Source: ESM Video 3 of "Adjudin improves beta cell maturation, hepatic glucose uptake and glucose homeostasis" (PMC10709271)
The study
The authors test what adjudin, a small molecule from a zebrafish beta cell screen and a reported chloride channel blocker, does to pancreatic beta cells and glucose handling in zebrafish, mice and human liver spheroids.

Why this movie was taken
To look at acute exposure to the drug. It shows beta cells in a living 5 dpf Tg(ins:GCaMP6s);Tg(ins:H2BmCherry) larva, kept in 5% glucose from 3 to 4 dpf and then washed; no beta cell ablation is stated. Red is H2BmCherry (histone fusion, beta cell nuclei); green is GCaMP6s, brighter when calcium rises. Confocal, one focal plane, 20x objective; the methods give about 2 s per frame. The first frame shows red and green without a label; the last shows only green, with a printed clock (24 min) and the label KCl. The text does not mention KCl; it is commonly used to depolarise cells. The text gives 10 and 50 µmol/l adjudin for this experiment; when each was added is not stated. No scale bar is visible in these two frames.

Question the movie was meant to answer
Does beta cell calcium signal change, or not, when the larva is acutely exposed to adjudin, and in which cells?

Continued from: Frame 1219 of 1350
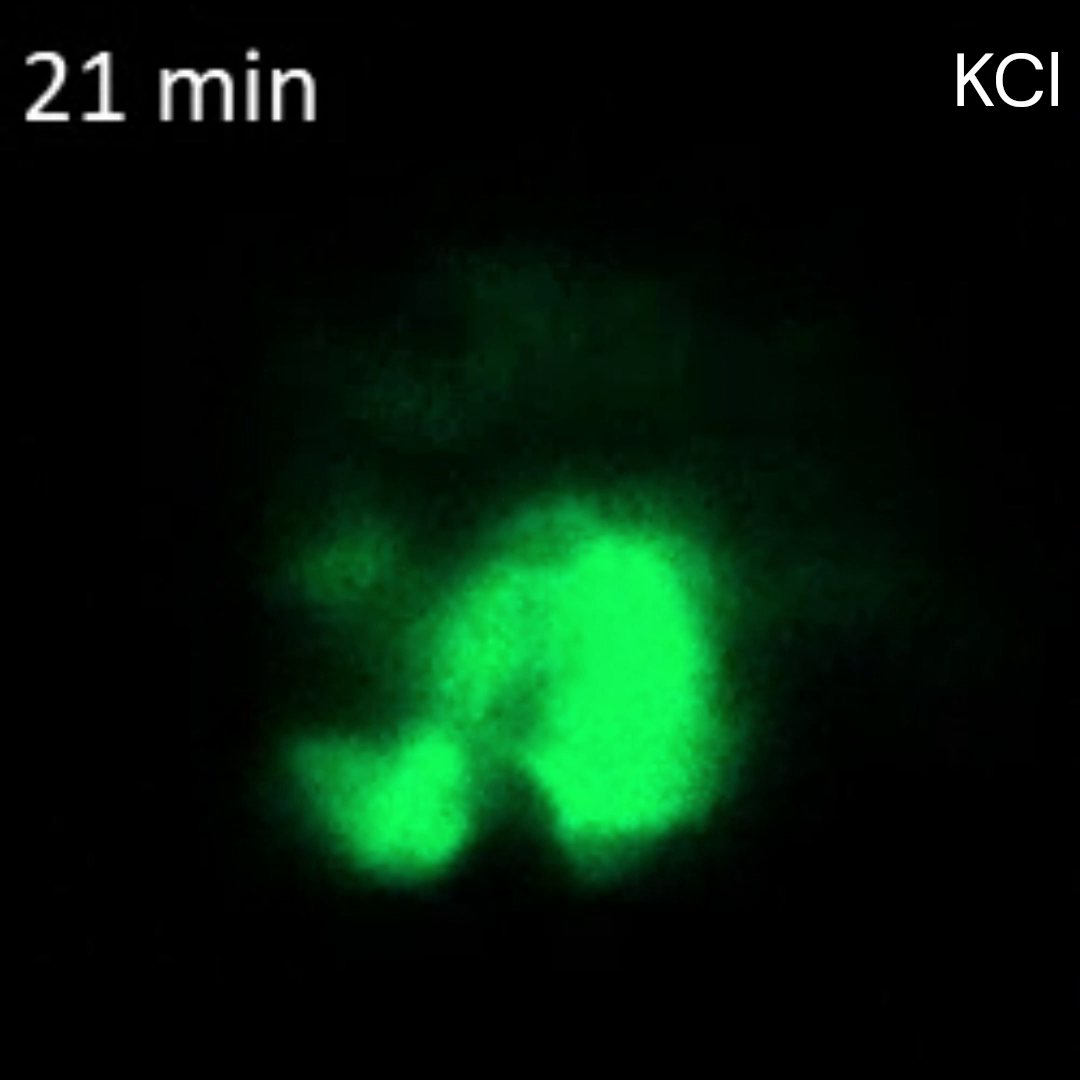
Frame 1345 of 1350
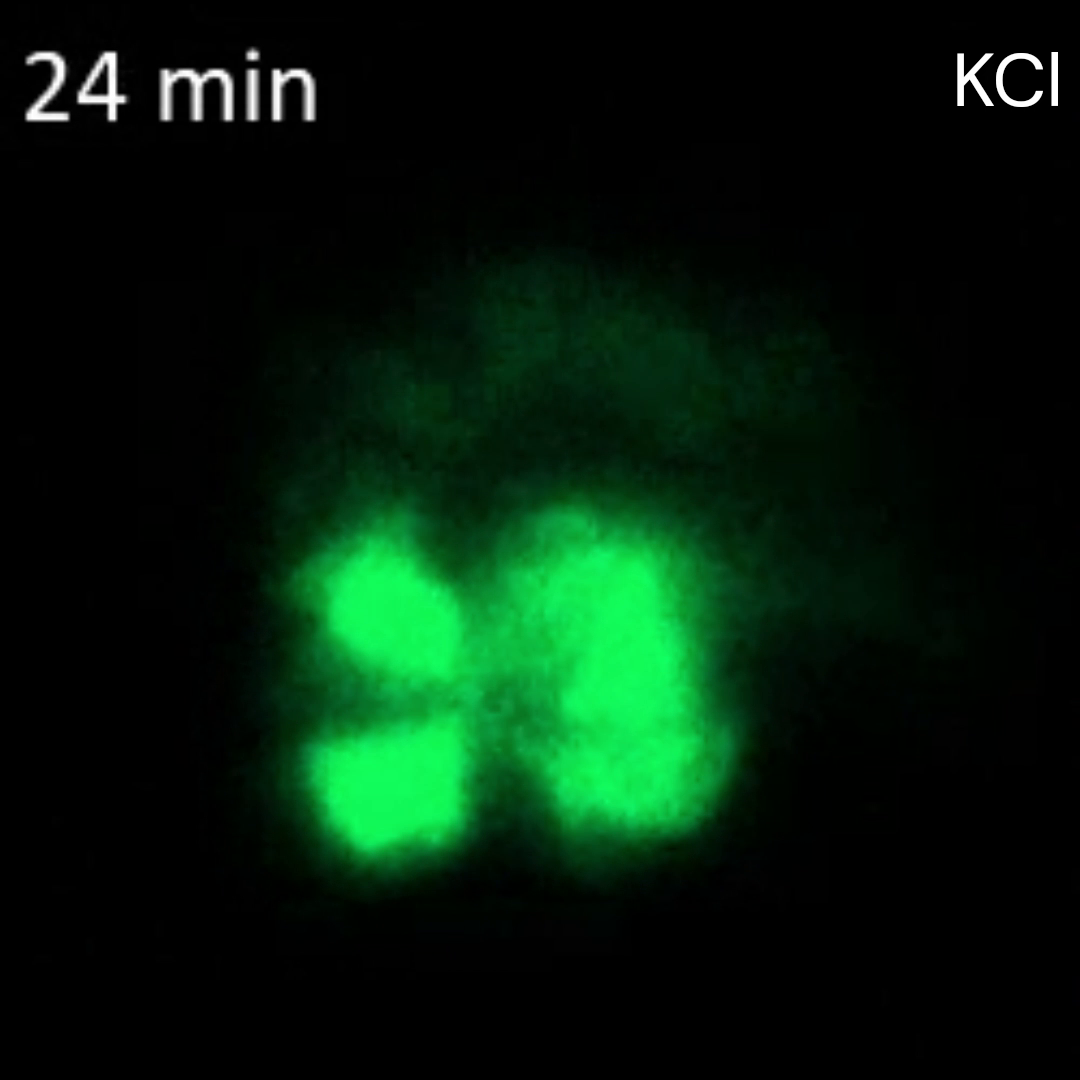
Several beta cells are now very probably holding high calcium together under KCl, although tissue movement changes which ones are seen. The elongated cell, the central region and the near-side edge cell first strengthen to the display limit. Within about 25 seconds the intermediate edge cell reappears as a sharp, bright wedge and the central region falls to haze, a combination that fits an oblique focal shift. The far-end cells and the late-flaring cell come back with the wedge and, for a short time, are about as bright as the far-end cells were in the first adjudin wave, so they too still raise calcium. Both edge cells then stay bright for over a minute, as sustained depolarisation and voltage-gated calcium entry would predict. The elongated cell never drops far, and the central region recovers late as the wedge shrinks and the far-end cells dim.

The intermediate cell's earlier drop under KCl was therefore probably lost focus, and the similar handover under 50 µmol/l adjudin may be too.

With several cells at the display limit, KCl shows continued responsiveness but not relative response size. The joint rise around the switch to 50 µmol/l and the wave under 10 µmol/l remain the best evidence for adjudin raising calcium in a subset, without a vehicle control.

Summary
Beta cells turn depolarisation into calcium entry, which triggers insulin release; GCaMP6s reports the net calcium change in each cell. At baseline (0–3 min, frames 151–295) signal was low, but the central cell had one prolonged spontaneous elevation and began a second that lasted into the drug period. In the first minute of 10 µmol/l adjudin (from 3 min) nothing clearly changed. From about 4.5 min (frames 373–526) the pair, the intermediate edge cell, the far-end cells and finally a cell across the far end (7 min) brightened in turn and mostly faded, while the central cell fell low. At about 9 min, still under 10 µmol/l, cells between the central cell and the far end flared. Within about 20 seconds of the 50 µmol/l label (9.7 min) the near-side edge cell and elongated cell rose strongly, followed by the intermediate edge cell and far-end cells (frame 715). Activity waned in some cells after 13 min, returned around the elongated cell at 16 min, and rose in several cells just before KCl was named (19.4 min). Under KCl (to 24 min) the elongated cell, central region and both edge cells reached or neared the display limit, as direct depolarisation would predict, and the far-end cells brightened briefly.

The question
Partly. Calcium signal very probably rises after adjudin in many of the visible cells, at different times: the pair, the far-end cells and, more modestly, the intermediate edge cell under 10 µmol/l (frames 373–526); then the elongated cell, near-side edge cell, intermediate edge cell and central region around the dose change (frames 586–715), strengthening in the intermediate cell to frame 883. In both periods cells went well beyond their baseline of frames 151–295 and beyond what focal swings produced there. The central cell did not gain in the first wave. The movie does not establish that adjudin caused either rise. One cell was active untreated, the islet moved through one focal plane, and this is one larva without a vehicle addition. The second rise began before the 50 µmol/l label, so it cannot be pinned to that dose. In the same paper's movie of a DMSO-treated larva after beta cell ablation, calcium stayed low through a glucose addition until KCl, and the steep KCl rise came three to four minutes after its label. That weakens simple disturbance and warns that bath additions may reach the islet late, but that larva is not a matched control.

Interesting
1. The central cell was active before treatment while its neighbours stayed quiet. Compared at moments when the edge and far-end cells looked alike, it was nearly three times brighter during its first elevation, so focus alone does not explain it; confidence is fairly high. It may be more excitable or receive local input. Zebrafish larval beta cells are coupled in basal glucose, partly under neural control (PMC9007585), so a lone active cell deserves a longer baseline, with fast volumetric imaging normalised to H2BmCherry.

2. A suspected chloride channel blocker was followed by rises, although chloride leaving mouse beta cells depolarises them (PMC12220942). Adjudin also inhibits mitochondria and lowers ATP in cancer cells (PMC7470106); that might slow calcium clearance, though it should also open KATP channels. The later waning and return, partly in a cell nearer the near end than the original pair, could reflect such opposing effects or shifting focus. Confidence in any route is low. Simultaneous voltage and calcium imaging with calcium channel blockers, diazoxide and vehicle would separate them.

3. The near-side edge cell sat out the first wave, then rose about fourfold within two images, about 20 seconds after the dose change. It may have a higher threshold or receive drug later; zebrafish beta cells do differ in function with age and position (PMC5610262). Confidence is moderate, because it was in view throughout but at varying depth. Repeating with single doses and a vehicle step, then staining the same cells for maturity markers, would test it.

